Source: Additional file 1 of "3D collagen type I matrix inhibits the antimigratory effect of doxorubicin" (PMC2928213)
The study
The authors culture human fibrosarcoma HT1080 cells either on a flat 2D substrate or inside a 3D gel of type I collagen, with or without low doses of the anticancer drug doxorubicin. They compare cell migration, shape, actin organisation and adhesion-related proteins.

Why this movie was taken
It is part of the basic description of cell shape and movement, and is the 2D counterpart of a movie of cells inside the collagen gel. It is a single panel of time-lapse transmitted-light videomicroscopy (apparently phase contrast), following one HT1080 cell on a 2D substrate, with no fluorescent marker. The caption mentions no drug, so the cell is presumably untreated, but this is not stated outright. Cells were kept at 37°C in 5% CO2. The exact substrate (probably culture plastic), frame interval, total duration and scale are not given for this file, and no clock or scale bar is visible in the frames supplied.

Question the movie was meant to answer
What shape does an HT1080 cell have on a flat substrate, and how do its shape, edges and position change over time?

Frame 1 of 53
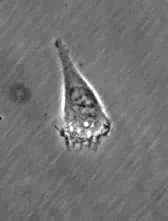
This HT1080 fibrosarcoma cell crawls, when it migrates, by coupling actin assembly to adhesion and contraction. In mesenchymal cells like this, Arp2/3-driven branched actin pushes out a thin lamellipodium, bundled actin forms spikes, integrins anchor the new membrane to the substrate, and myosin II pulls the body forward and frees the tail. On a flat surface all the grip lies beneath the cell, so the movie asks what shape and edge behaviour this produces, for comparison with cells surrounded by collagen.

The cell is already strongly polarised. It is anchored at a narrow tip and widens past the nucleus, recognisable by its dark, nucleolus-like bodies, to a broad, irregular margin. That margin is probably the front: dark ribs project from it with thin membrane between them, as expected of actin bundles or folds in a ruffling lamellipodium, although retraction fibres on a withdrawing edge could look similar. The smooth, nearly straight flanks suggest cortical tension between the front and the tail, and their phase halo fits a thick body with little protrusion there. Phase-bright vesicles crowd between nucleus and front; they may be macropinosomes formed by ruffling, but lipid droplets or other vacuoles are possible. Later frames must show whether the broad edge actually advances.

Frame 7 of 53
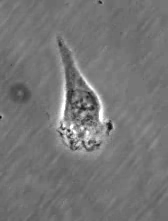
The cell is ruffling vigorously without gaining ground. Between consecutive frames the ribs at the broad margin are replaced by curled, shifting folds, yet its outer limit hardly advances. This favours an active lamellipodium over the retraction fibres considered earlier, which would tend to persist as fixed strands. Probably actin assembly keeps raising membrane sheets that fold back because too few adhesions hold them down. The bright vesicles among the folds change in number and arrangement, which fits macropinosomes better than stable droplets, though uptake itself cannot be seen.

The cell's outline is being reshaped on one side. One front corner draws in, its straight flank bending around the nucleus from about frame 5, probably as adhesion there weakens and cortical tension pulls the edge in; a compact dark ruffle then stands out at that corner. The nucleus shifts slightly toward the front, while the slimmer tail stays extended, so the rear has not released and whole-cell migration is not yet evident.

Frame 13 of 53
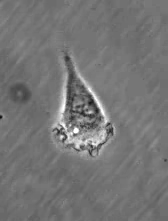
The tail has begun to give way. The rear tip stays close to its place until about frame 8, then draws steadily toward the nucleus, leaving faint strands beyond its dark end that are probably retraction fibres still stuck to the substrate. Myosin II contraction and rear adhesion turnover would explain this gradual shortening; a sudden detachment would look more like a snap. The front margin advances only slightly and the nucleus shifts little, so the cell is mainly shortening.

The front also widens: the flank that had bent around the nucleus straightens into a taut line from tail to front corner, so the earlier indentation there was temporary. By frame 13 ruffles are most compact at the two corners, with flatter lamella between them.

A large phase-bright vesicle appears behind the ruffles by frame 10, stays nearly in place and shrinks slightly. A newly closed macropinosome losing fluid would behave this way, though its closure was not seen.

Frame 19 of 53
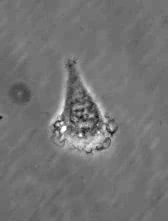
The tail keeps shortening, but more slowly, and its tip changes character. It thickens from a dark point into a blunt stub, and by frame 19 small dark projections fringe it. They could be retracting membrane folding up, or weak local protrusion where rear tension has dropped; one frame cannot separate these. The nucleus moves closer to the front while the front limit gains nothing, so the cell body is being drawn into a stalled lamella, probably by myosin II.

Ruffling along the front is intermittent. Around frames 15-16 the middle of the margin is nearly bare and folds concentrate at the two corners; by frames 17-19 folds again rim most of the margin, several curling into closed-looking loops. Actin assembly therefore probably flares locally instead of driving one steady edge.

The large vesicle shrinks further, supporting the macropinosome reading, as another bright one stands out beneath a corner ruffle at frame 19.

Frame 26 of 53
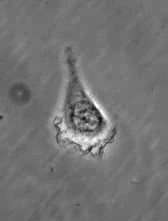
The cell reverses its rear shortening: the tail grows outward again, so the cell is still not committed to moving forward. Between frames 20 and 21 a faint process with a rounded end appears beyond the old dark tip, already about a third of a nuclear width long. It gains only a little more by frame 24 as its interior darkens, then holds, leaving a narrow tail by frame 26. This supports the local-protrusion reading of the fringed stub. Actin assembly probably resumed at the rear, perhaps along retraction fibres that kept their grip, but the sudden start and rounded end would also fit a pressure-driven bleb that later filled with cytoplasm. Passive stretching fits less well, because the nucleus stays in place.

The front again churns without clear net advance. Folds gather at the two corners around frame 23, become spiky at frame 24, and rim most of the margin by frames 25-26, as if actin flares die and restart.

The bright vesicles beneath the ruffles largely disappear by frame 21. The corner one is lost within about a frame, so it may have been an open fold or a cup that failed to seal, rather than a slowly shrinking macropinosome.

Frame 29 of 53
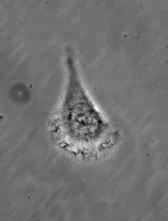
The front is beginning to spread into a thinner, rounder lamella, while the rear still holds. Folds rim most of the margin at frame 26, leave a gap in its middle at frame 27 and close again at frame 28, continuing the intermittent actin flares. By frame 29 they are short, separate pieces, and faint, flat membrane extends past them at both corners, making the front slightly wider. Probably more of the new membrane is adhering instead of lifting and curling back, though a small focus change could also soften the folds.

The nucleus and surrounding cytoplasm move slightly toward the front while the tail tip stays put, its end thin and faint. The cell body is therefore being drawn forward against a rear that has not released, so the cell stretches rather than migrates.

A bright spot behind the folds at frame 28 is gone by frame 29, again more like a transient membrane pocket than a lasting macropinosome.

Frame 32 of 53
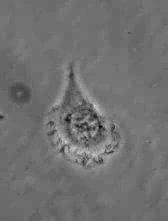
The cell makes its clearest step of forward movement so far, with front, nucleus and rear all shifting the same way. The front gains ground in small steps from frame 29 to frame 32 and the nucleus follows a little. The tail tip barely moves until frame 30, then draws in steadily through frames 31 and 32, so its release follows the first front advance. Rear adhesions probably yielded under myosin II tension, possibly helped by the spreading front, but protrusion and release could also have coincided by chance. The tail retracts about one and a half times as far as the front advances, so the cell shortens as it moves.

The lamella also wraps further around the nucleus. Folds form an almost continuous rim at frame 30, then break into separate ribs and clumps that reach farther back along both flanks, shortening the smooth edges. This supports the spreading suggested at frame 29 over a focus change, which would not carry the margins outward. Protrusive actin activity is probably broadening, and new membrane is holding even while it ruffles.

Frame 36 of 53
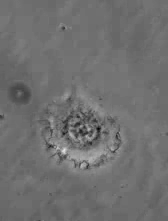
The cell loses its tail and much of its front-rear polarity, becoming a flatter, rounder "fried egg". The rear tip keeps drawing in, slightly faster than before, through frame 35, and by frame 36 only a faint stub remains beside the cell body. Rear adhesions are probably yielding progressively under myosin II tension; the retraction is quick but spans several frames, so it was not a single snap. The front limit almost stops, yet the nucleus keeps moving forward at about its earlier pace. The cell body is therefore still being carried into a lamella that is no longer extending ahead of it.

Protrusion broadens unevenly. Along one flank, ruffles and thin lamella spread outward and back toward the tail base, mainly at frames 35-36. The opposite flank stays straight and bright-edged until frame 35, then its halo weakens, consistent with the rear flattening. The tail's membrane and cytoplasm may feed this spreading, but that is a guess.

Ruffles now lie outside a smooth, organelle-poor lamella. Some curl into closed-looking loops, possibly macropinocytic cups, though sealing is not visible.

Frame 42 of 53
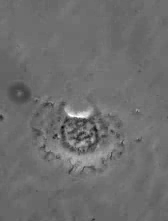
The cell regains a front-rear axis, replacing its lost tail with a broad, indented rear. As the tail stub fades at about frames 37-38, a faint phase-bright patch already sits beside its old base; it brightens at frame 39, curves at frame 40, and by frame 42 has become a sharp arc that widens and closes in on the nucleus. The arc is probably the halo of a thick, steep rear edge pulled inward by myosin II between two flanks that still grip the substrate; a large bleb or vacuole is a less likely alternative.

The flank that was already spreading moves farther out, while the opposite one barely changes. The front gains only a little ground. The nucleus continues forward and begins to drift toward the spreading flank, ending close behind the rear edge. The cell thus becomes a wide, somewhat lopsided fan, and the rounding at frame 36 looks like a transition between two polarised shapes. Front ruffling stays intermittent: the mid-front is nearly smooth at frame 41 and ribbed again at frame 42, so protrusion and contraction are probably now segregated, though sustained migration remains unproven.

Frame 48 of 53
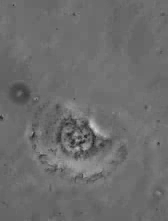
The cell relaxes its contracted rear and then re-forms a contracted edge at one rear corner, so its polarity axis is turning rather than settling. The steep rear arc is still crisp but dimmer at frame 43, blurs at frame 44 and is only a diffuse patch by frames 45-46, while granular cytoplasm spreads back a little behind the nucleus. A small bright spot remains at one end, strengthens at frame 47, and becomes a sharp, oblique arc by frame 48. This shift fits the halo of a changing cell edge better than a vacuole. Probably myosin II tension eased across the old indentation and concentrated at the corner, where that flank has lost its rear ruffles and been pulled in.

The opposite flank gains a little more ground at frame 43 and then stays spread and ruffled. The front advances by about a fifth to a quarter of a nuclear width, and the nucleus follows slightly while still drifting toward the spread flank. That drift began before the corner arc formed, so spreading on one side may have helped to turn the axis, rather than contraction alone. The segregation suggested at frame 42 proved unstable, although protrusion now lies roughly opposite the new concave edge.

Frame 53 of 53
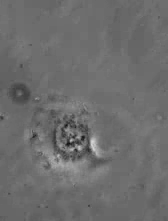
The cell turns its polarity axis further: the contracted edge moves along one flank, while ruffling fades from the original front. The bright arc slides from the old rear corner along the nucleus toward that flank and becomes more curved. The flank loses most of its ruffles by frames 50-51, then narrows to a dark, tapered point by frames 52-53. Myosin II tension is probably pulling this side in while its last adhesions hold, making it the new rear. A faintly darker area remains beyond the arc where the flank had lain; it may be thin membrane left behind or only an image residue.

The original front still carries folds at frame 51 but is nearly bare by frames 52-53, while folds on the opposite flank remain visible, so defocus alone is unlikely to explain the loss. That flank ruffles without clearly advancing. Faint folds with thin lamella appear where the tail once was, so the former rear may be protruding again. The nucleus stops moving toward the old front and shifts sideways toward the ruffled flank, in line with the new axis.

Across the movie, this cell on a flat substrate changes from elongated to rounded to fan-shaped. Its edges remodel constantly, but its nucleus moves only about one nuclear width, probably because protrusion and contraction rarely stay aligned.

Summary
A mesenchymal cell like HT1080 moves when actin-driven protrusion, integrin adhesion and myosin II contraction line up along one axis; here they rarely did. No molecule is labelled, so these causes are inferred. The cell began elongated, with a narrow tail and a broad ruffling front. Up to frame 19 the tail shortened and the nucleus moved frontward, but the front gained little, probably because much new membrane folded back instead of adhering. The tail regrew abruptly at frames 20-21 while the nucleus paused until about frame 26; then the front spread and the nucleus moved forward again as the rear yielded from frame 31. By frame 36 the tail was nearly gone and the cell was flatter and rounder. One flank spread from about frame 35 to frame 43. A steep, concave rear edge formed by frame 42, making a wide fan, but relaxed by frame 45. A contracted edge then re-formed at one corner by frame 48 and shifted along the flank by frame 53, while ruffles persisted on the opposite side. Polarity was therefore repeatedly rebuilt and turned.

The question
The movie answers the question partly: clearly for this one cell, but not for HT1080 cells in general. On a flat substrate the cell has no single shape. It is elongated with a tail (frames 1-35), briefly rounded (frame 36), then broad with an indented edge (frames 42 and 53). Its front edge is wide, thin and ruffled, and ruffling flares and fades locally; smooth edges are under probable tension. The nucleus travels about one of its own widths toward the front and, from about frame 37, also drifts sideways by roughly a third of a width. Speed and persistence cannot be measured without a scale and frame interval. Image contrast falls through the movie, even for fixed marks on the substrate, which makes the thinnest late margins uncertain.

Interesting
First, the retracting tail grew out again (frames 20-26) while the nucleus stayed in place, most of the new length appearing within one frame interval. This suggests the rear can protrude, perhaps along retained retraction fibres or first as a bleb. I am fairly confident of the regrowth, less of its cause. Imaging labelled actin, membrane and paxillin, with and without Arp2/3 inhibition, would test it.

Second, the concave edge disappeared and re-formed elsewhere beside the nucleus (frames 42-53). It may mark a contractile zone whose position sets the new rear. However, one flank had spread and the nucleus had begun drifting toward it before the new edge formed, so protrusion could equally have led the turn; in Dictyostelium, polarity can be started from either the front or the rear (PMC5863766). I am moderately confident that it is a cell edge, but its link to myosin is a guess. Labelled myosin light chain, a RhoA sensor and local ROCK inhibition would show whether contraction precedes turning.

Third, bright vesicles appeared behind ruffles; one shrank slowly (frames 10-19), as macropinosomes do while they mature (PMC6304743), and others vanished quickly. Some may be macropinosomes and others unsealed cups. My confidence is low to moderate; fluorescent dextran uptake with a membrane marker, with and without EIPA, would separate them.

